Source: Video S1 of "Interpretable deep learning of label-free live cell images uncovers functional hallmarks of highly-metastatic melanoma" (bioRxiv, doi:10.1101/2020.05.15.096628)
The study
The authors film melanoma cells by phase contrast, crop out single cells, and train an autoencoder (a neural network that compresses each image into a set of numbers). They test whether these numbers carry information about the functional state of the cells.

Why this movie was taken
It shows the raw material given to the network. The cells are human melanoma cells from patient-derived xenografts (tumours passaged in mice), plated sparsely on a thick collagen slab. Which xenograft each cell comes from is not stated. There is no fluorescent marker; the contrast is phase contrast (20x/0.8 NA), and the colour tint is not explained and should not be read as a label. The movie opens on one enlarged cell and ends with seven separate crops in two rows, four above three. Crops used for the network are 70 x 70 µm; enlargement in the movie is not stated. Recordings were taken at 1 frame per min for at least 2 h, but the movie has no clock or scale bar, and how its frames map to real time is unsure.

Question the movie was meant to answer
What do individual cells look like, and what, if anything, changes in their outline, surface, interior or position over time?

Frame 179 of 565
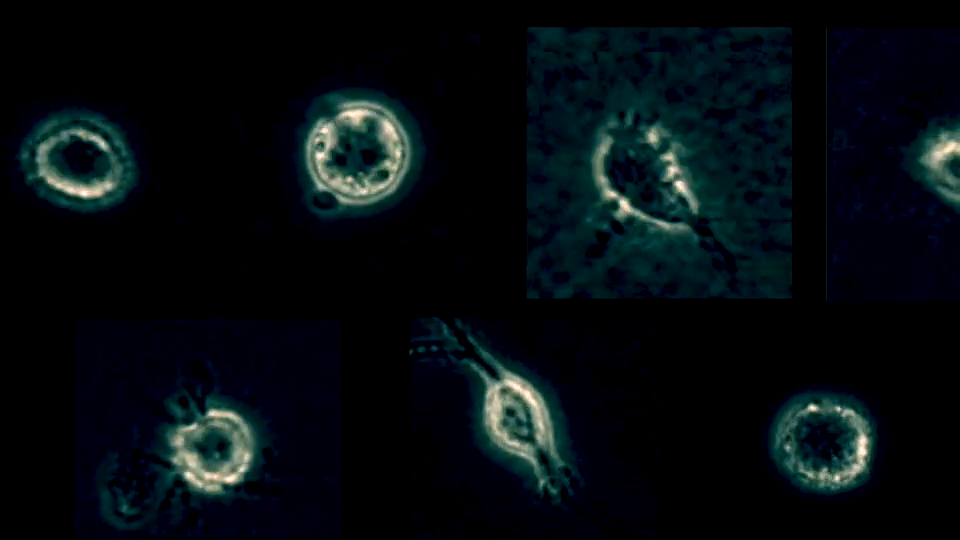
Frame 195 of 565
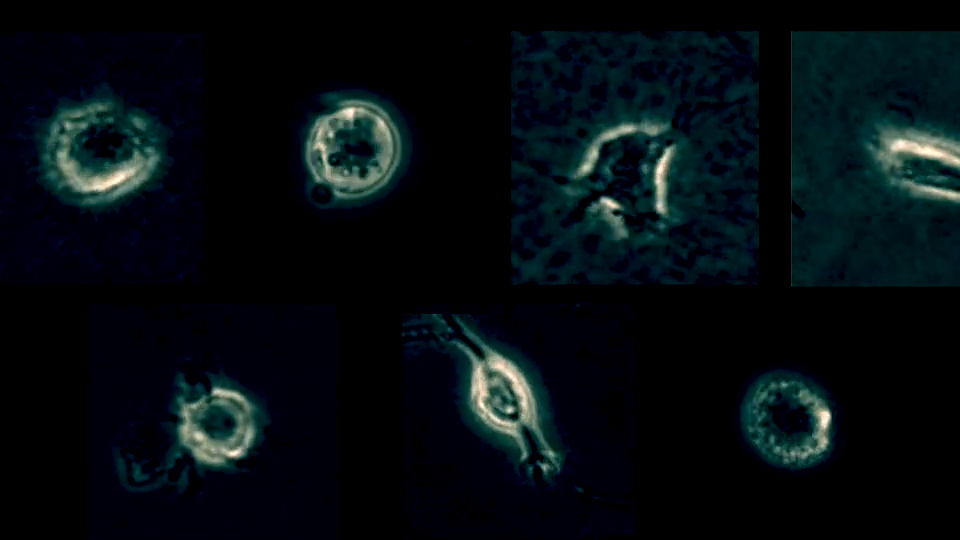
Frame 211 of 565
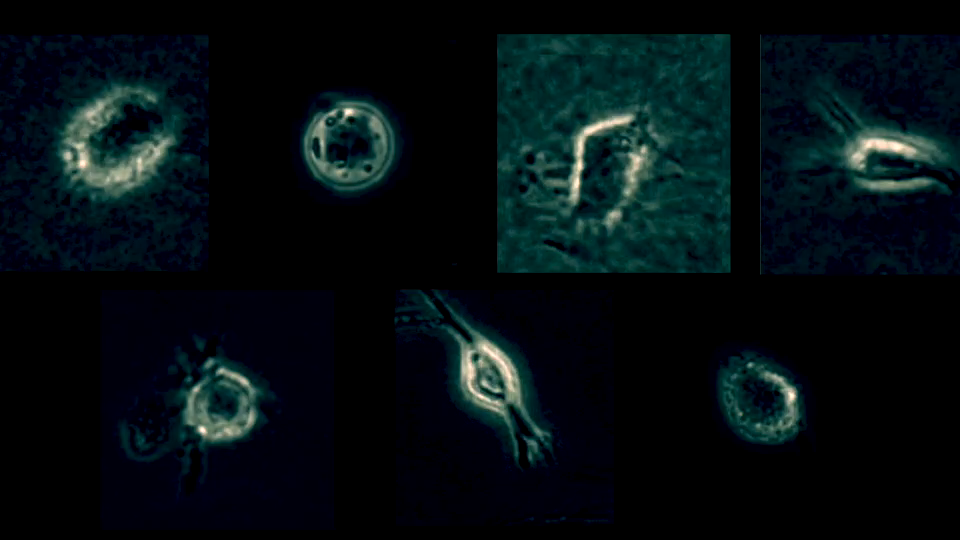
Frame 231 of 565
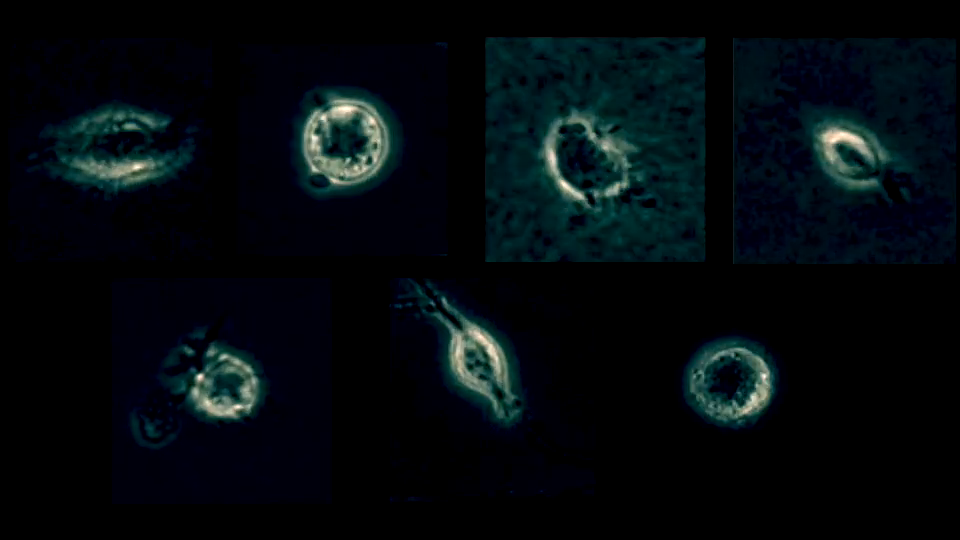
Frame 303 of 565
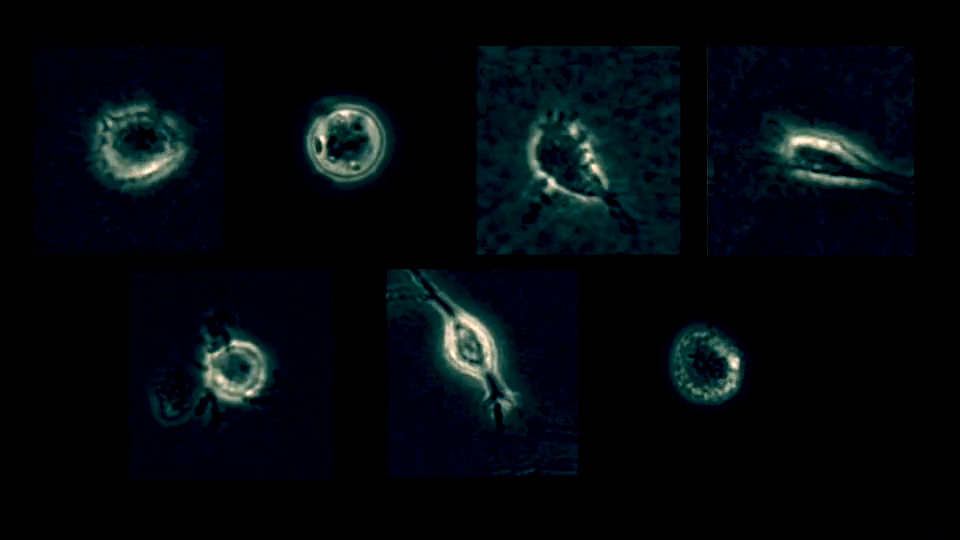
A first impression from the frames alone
The far cell snaps short, then straight parallel strands appear at the end away from its dark process. Frames show slow lengthening into a wedge with a dark process, collapse over two or three frames, then several straight strands fanning from the opposite end as the body lengthens again. They are prominent after the collapse and not evident in the wedge stage (258, 291). Established: migrating cells can store tension and release an end abruptly. Inference: one end may slip and load shift to the other, pulling fibres taut or driving new protrusions there. The strands could instead be retraction fibres marking where the body had been. These readings predict opposite directions of travel, which the cell-centred crop hides.

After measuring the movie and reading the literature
Crawling melanoma cell's tail snaps toward its spiky front
One melanoma cell crawled forward with a stretched tail, pulled the tail in within about a minute, grew straight spikes ahead of it, mostly after the snap though the front had already begun to change, and then drew back.

The tests that would settle cause and material (actin or membrane label, collagen channel, traction, more events) could not be run. What follows is one event in one of seven cells in Video S1.

The first reader saw a cell lengthen, snap short, then show straight strands at the end away from its dark process. The sequence is there. The panel is a loop replayed about every 62 frames, so the repeated collapses are one event. Successive passes sample different source frames; merged, they give 127 states, near the stated 1 frame/min for 2 h. The minute scale is inferred. The collapse appears in every pass tested without a consistent jump in other panels, so it is not a splice. The change from 274 to 275 is a cut.

Registering the crop on collagen recovers what the cell-centred view hides. The cell advances left for about 72 states, so the dark process on the right is a trailing tail. In one to two states the right edge of the body then jumps 35 px (about 12 um) forward; the left edge moves no more than its usual jitter. From t98 the body goes back right. Registration is weakest at the collapse (0.51), and long-lag matches agree only roughly.

The strands stand on ground the body had not covered in the record, so on first appearance they are not fibres left behind by it. At matched background texture, ridge response is 2.9 before (t51-61), 7.4 after (t95-108), and 3.6 once that end withdraws (t117-126). Most of the rise follows the collapse (2.9 at t72, 6.4 at t84). By eye, the front already widens and bears dark ticks from about t62, but the ridge measure dips at t65-70 and does not confirm this independently. The left edge is faster after the collapse than just before, yet no faster than in its earlier advance. Thus order in time fits the reader's idea of release promoting protrusion, but causation is neither shown nor required. Growing protrusions are the likeliest reading; taut collagen remains open. Calling the late left strands retraction fibres is inference.

Nothing similar occurs among 11 tracked S2 cells or the S8 cell, but few of these elongate, so the negative is weak. The source passages and seven figures read do not report the event. A 1D-migration review already describes oscillating rears behind steady fronts, stick-slip and reversals. What remains is a clear but ordinary example.

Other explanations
(1) Retraction fibres on first appearance: contradicted within the record, as the body came from the right; ground covered before filming cannot be excluded. About 5%. The label may fit the late left strands (t98-126), inferred.
(2) Collagen fibres pulled taut: outward lengthening favours protrusion, but tension-aligned fibres could also build up and relax. About 15%; could coexist.
(3) Tail release triggers or boosts front growth. For: ridge response is 2.9 at t72 and 6.4 at t84. Against: visible front change from about t62; and left-edge speed after the collapse (0.80-0.89 px/state, t74-92) exceeds the slow stretch just before (0.38, t60-72) but not earlier advance (0.92 at t12-30, 0.79 at t30-54). One event cannot separate trigger from coincidence. About 25% as a contribution, not exclusive of the best explanation.
(4) Splice, crop jump or contrast artefact for the whole sequence: rejected by the loop, panel and matched-background checks. About 3%.

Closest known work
Nearest opened: PMC11062138 (passages; review of 1D migration): a moving state where the back oscillates while the front moves almost steadily, stick-slip, reversals, weak front-back coupling. Same: advancing front, jumping rear, later reversal. Differs: micropatterned lanes, largely MDA-MB-231; here one PDX melanoma cell on an open collagen slab with strand fans.
PMC6863396 (passages): rapid rear retraction of cancer cells in 3D matrix, with front lamellipodia and filopodia; rear is rounded, caveolae/RhoA mechanism measured. Same: fast rear retraction. Differs: mechanism untestable here.
PMC9395190 (passages): time-shifted contraction-extension cycles at two ends of fibroblasts in 3D cell-derived matrix. Same: two-end cycle. Differs: labelled, 3D.
PMC7153896 (passages): MDA-MB-231 compacts as the rear catches up, then repolarises at lane ends. Differs: imposed boundary.
PMC10881163 (not opened, abstract only): fibroblasts with irregular, abrupt retractions of a narrow trailing edge.
What is left as new: only this example, in this cell type and on this substrate. Retraction-induced spreading and Hennig et al. 2020 are leads from memory; searches 20 and 34 did not return those papers.

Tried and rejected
Strand-tip tracking failed for t66-112 (reference areas fell outside the crop), so no tip speed is given. Ratio of strand response to background is unusable at t73-80, where background is clipped. Kymograph used qualitatively only. Collagen recoil was not measured. The earlier idea that ridge response rises continuously from before the collapse is withdrawn: it peaks at t60, dips, and rises mainly after t73. A paper sought from memory (PMC7384482) was not in the open collection.

